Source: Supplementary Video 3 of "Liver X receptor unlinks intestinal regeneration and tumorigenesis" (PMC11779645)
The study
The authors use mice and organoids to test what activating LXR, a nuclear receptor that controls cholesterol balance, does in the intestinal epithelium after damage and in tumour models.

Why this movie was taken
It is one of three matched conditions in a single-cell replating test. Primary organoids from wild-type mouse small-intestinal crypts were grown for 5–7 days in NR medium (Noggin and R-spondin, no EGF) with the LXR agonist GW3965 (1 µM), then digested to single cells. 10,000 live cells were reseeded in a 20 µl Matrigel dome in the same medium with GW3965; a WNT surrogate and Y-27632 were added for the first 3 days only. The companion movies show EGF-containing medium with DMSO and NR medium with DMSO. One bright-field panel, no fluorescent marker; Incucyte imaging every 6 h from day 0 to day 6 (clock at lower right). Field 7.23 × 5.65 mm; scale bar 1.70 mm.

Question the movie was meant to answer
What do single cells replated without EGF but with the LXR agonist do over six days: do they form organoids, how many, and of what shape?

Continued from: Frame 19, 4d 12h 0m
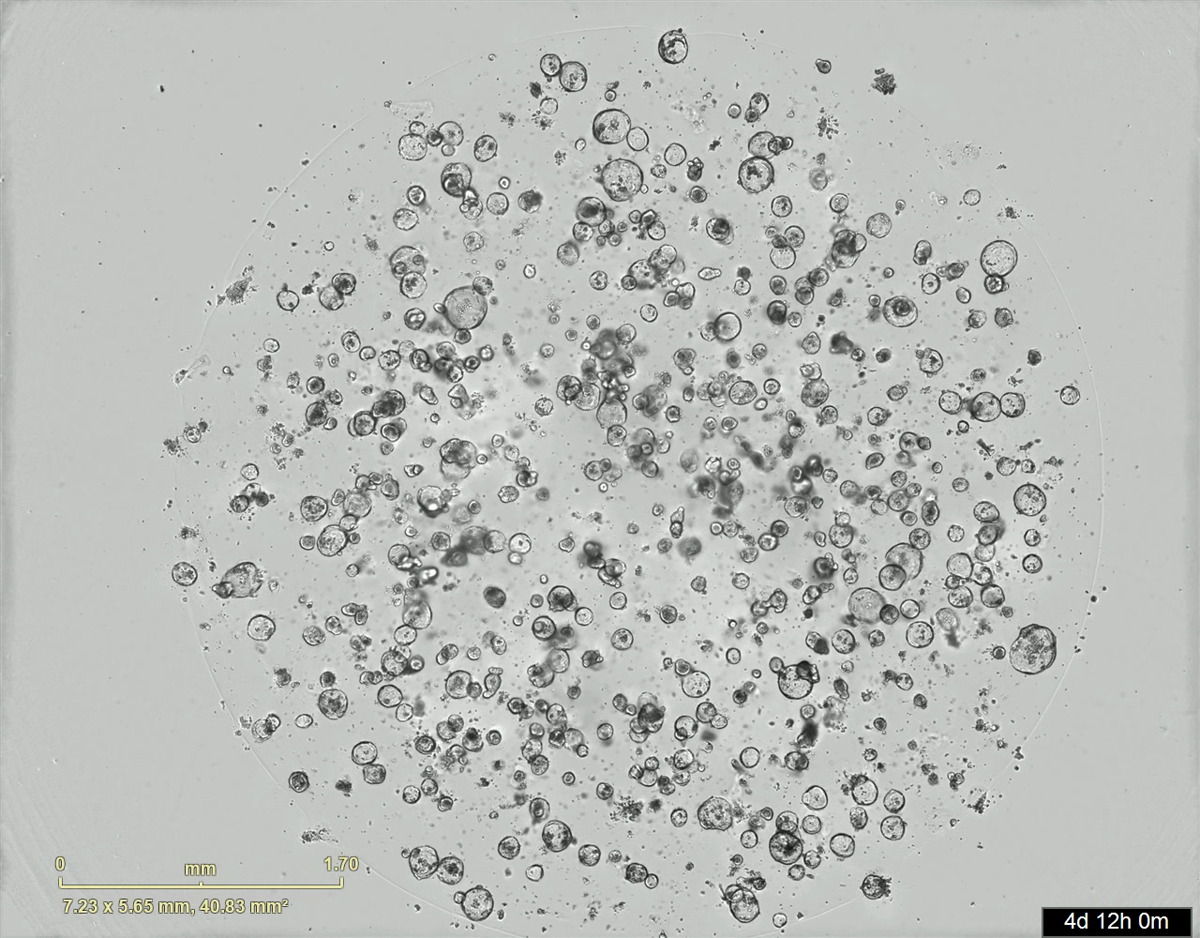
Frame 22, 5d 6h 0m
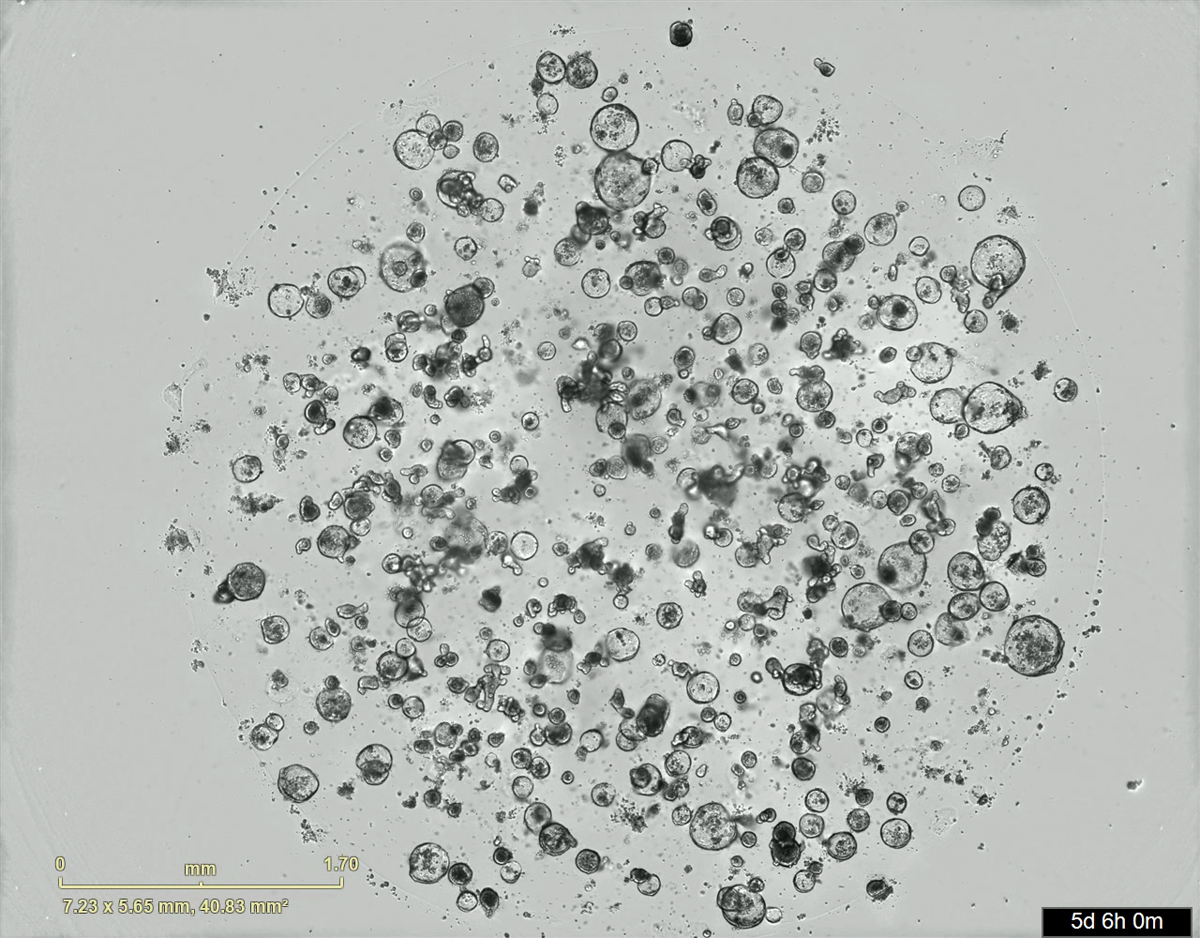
Loss of spherical symmetry is spreading through the population. By 5 d 0 h, many small epithelia in the dome's interior have become lobed or carry short, blunt projections, and several are clearly multi-armed, including the organoid that had started budding at both ends. In other intestinal organoids, lower uniform WNT lets Paneth cells create local niches, and actomyosin contraction folds crypts; removal of WNT surrogate and Y-27632 fits that sequence. Paneth cells are not marked here, however, and some lobes may be touching neighbours.

Many larger organoids remain round. The largest cyst, near the lower-right rim, reaches about 360 µm, so inflation and budding coexist; high lumen pressure may resist folding. The big cyst left of the upper centre stops widening at about 270 µm, then narrows slightly and darkens, probably as its wall thickens or shed cells accumulate. At the top rim, another first inflates to about 220 µm by 4 d 18 h, then shrinks within six hours to about 150 µm by 5 d 0 h and turns opaque, suggesting lumen collapse.

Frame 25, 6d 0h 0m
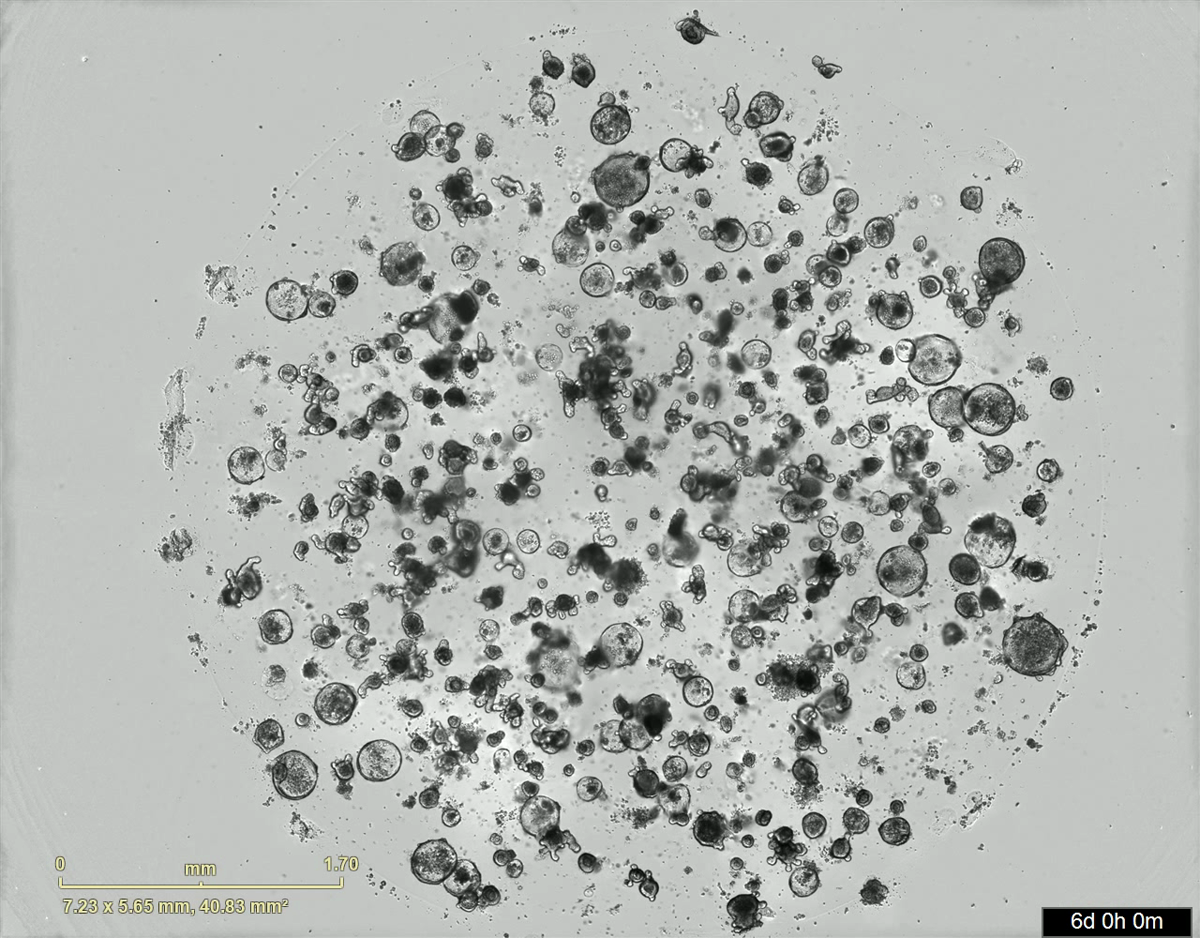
The organoids now follow two routes: some cysts keep inflating while many others deflate into dense or budded bodies. Near the dome's lower left, two neighbouring cysts widen from about 215-245 to 260-280 µm. Others shrink, often within one 6 h interval, too fast for cell loss alone: one near the bottom drops from roughly 290 to 200 µm and darkens by 6 d 0 h. Fluid leakage or absorption, plus contraction, probably empties these lumens.

Collapse is not always death. A cyst in the lower right shrinks from about 300 to 180-195 µm and becomes pear-shaped; the dark round organoid at the left rim becomes lobed, with a long curved arm. In other intestinal organoids, lumen volume falls by 20-80% as crypts go from bulged to budded, and enterocytes drive that change (PMC11999871). Recovery has limits too: the cyst that deflated and refilled around day 4 is now dense and sheds a wide granular halo, probably dying cells or ruptured lumen contents. The largest cyst barely widens, but blunt knobs now stud its rim, so inflation and early budding can coexist.

Seeded cells thus yield several hundred round and budded organoids without added EGF, persisting about three days after scheduled WNT-surrogate withdrawal. The matched EGF-free well given DMSO reaches a similar mixture, so organoid formation here cannot be credited to GW3965 from this well alone.

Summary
A dissociated crypt progenitor must survive alone, divide, polarise around a lumen and eventually rebuild the local WNT-producing niche needed for budding. Here, scattered single cells and a few clumps (0 h) gave rise to a growing minority, while most stayed small or faded. Small hollow epithelia were evident by 1 d 12 h. By 3 d, several hundred clear-rimmed cysts, many 70-100 µm across, had formed with WNT surrogate and ROCK inhibitor support. Growth probably combined division with fluid-driven stretching.

After the scheduled withdrawal of both at day 3, many cysts kept expanding, the largest reaching about 280 µm at 4 d 12 h, while others deflated or fragmented, including several near the dome's edge. The first clear buds appeared by 4 d 12 h, and lobed and multi-armed organoids became common from about 5 d. This fits loss of uniform WNT and return of contractility, although Paneth cells were not visible. By 6 d, inflated cysts, budded organoids and dense or deflated bodies coexisted, and the largest cyst, about 370 µm across, carried blunt rim knobs.

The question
Single cells replated without EGF but with GW3965 do form organoids, probably several hundred from 10,000 seeded cells, or at least a few percent. They are almost all round cysts through 3 d, still mostly round at 4 d 12 h with a few clearly budded, and a mixture of spheres, lobed or budded organoids and dense bodies by 6 d.

The movie answers formation and shape clearly, and number only partly: overlap and depth hide organoids, some may come from clumps or merged neighbours, and dark bodies may be dead. The 0 h, 3 d, 4 d 12 h and 6 d frames are the key evidence. The companion wells set limits on what GW3965 does here. EGF-free medium with DMSO also gives hundreds of cysts, similar failures at the dome edge and a similar final mixture; by a rough count it has only modestly fewer large cysts at 3 d, and it began with slightly fewer visible cells. EGF medium with DMSO has more large cysts at 3 d and is almost entirely dense and budded by 6 d. GW3965 is therefore not needed for organoid formation in these conditions, and a modest improvement needs replicate wells and careful counts.

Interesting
Many budded organoids are small and lie in the crowded interior, while several of the largest smooth cysts lie nearer the periphery; the EGF-free DMSO well looks similar. Lumen pressure may oppose folding, or crowding may alter signals. The pattern is moderately clear, the cause uncertain. Slowing fluid secretion with a CFTR inhibitor, varying seeding density and staining lysozyme would separate these.

Some cysts shrink within 6 h, with different outcomes. One at 3 d 18 h refills from about 120 to 200 µm in 18 h before becoming dense and shedding debris by 6 d; another becomes pear-shaped, and a third, at the left rim, buds. Deflation may assist crypt folding rather than signal death. I am confident of the rapid shrinkage and of the one refilling, but not of their purpose. Minute-scale imaging with a lumen dye and death marker would distinguish leak, absorption and rupture.

Early size poorly predicts final fate: the 1 d 12 h leader stalls near 3 d, collapses to a dense ball of about 95 µm by 3 d 18 h and never refills, while a smaller neighbour takes its place and reaches about 240 µm, with dips on the way, and the lower-right rim cyst overtakes both. Founder state or local environment may matter. This rests on few cysts; lineage barcoding with Lgr5 reporters and tracking of all cysts could test it.

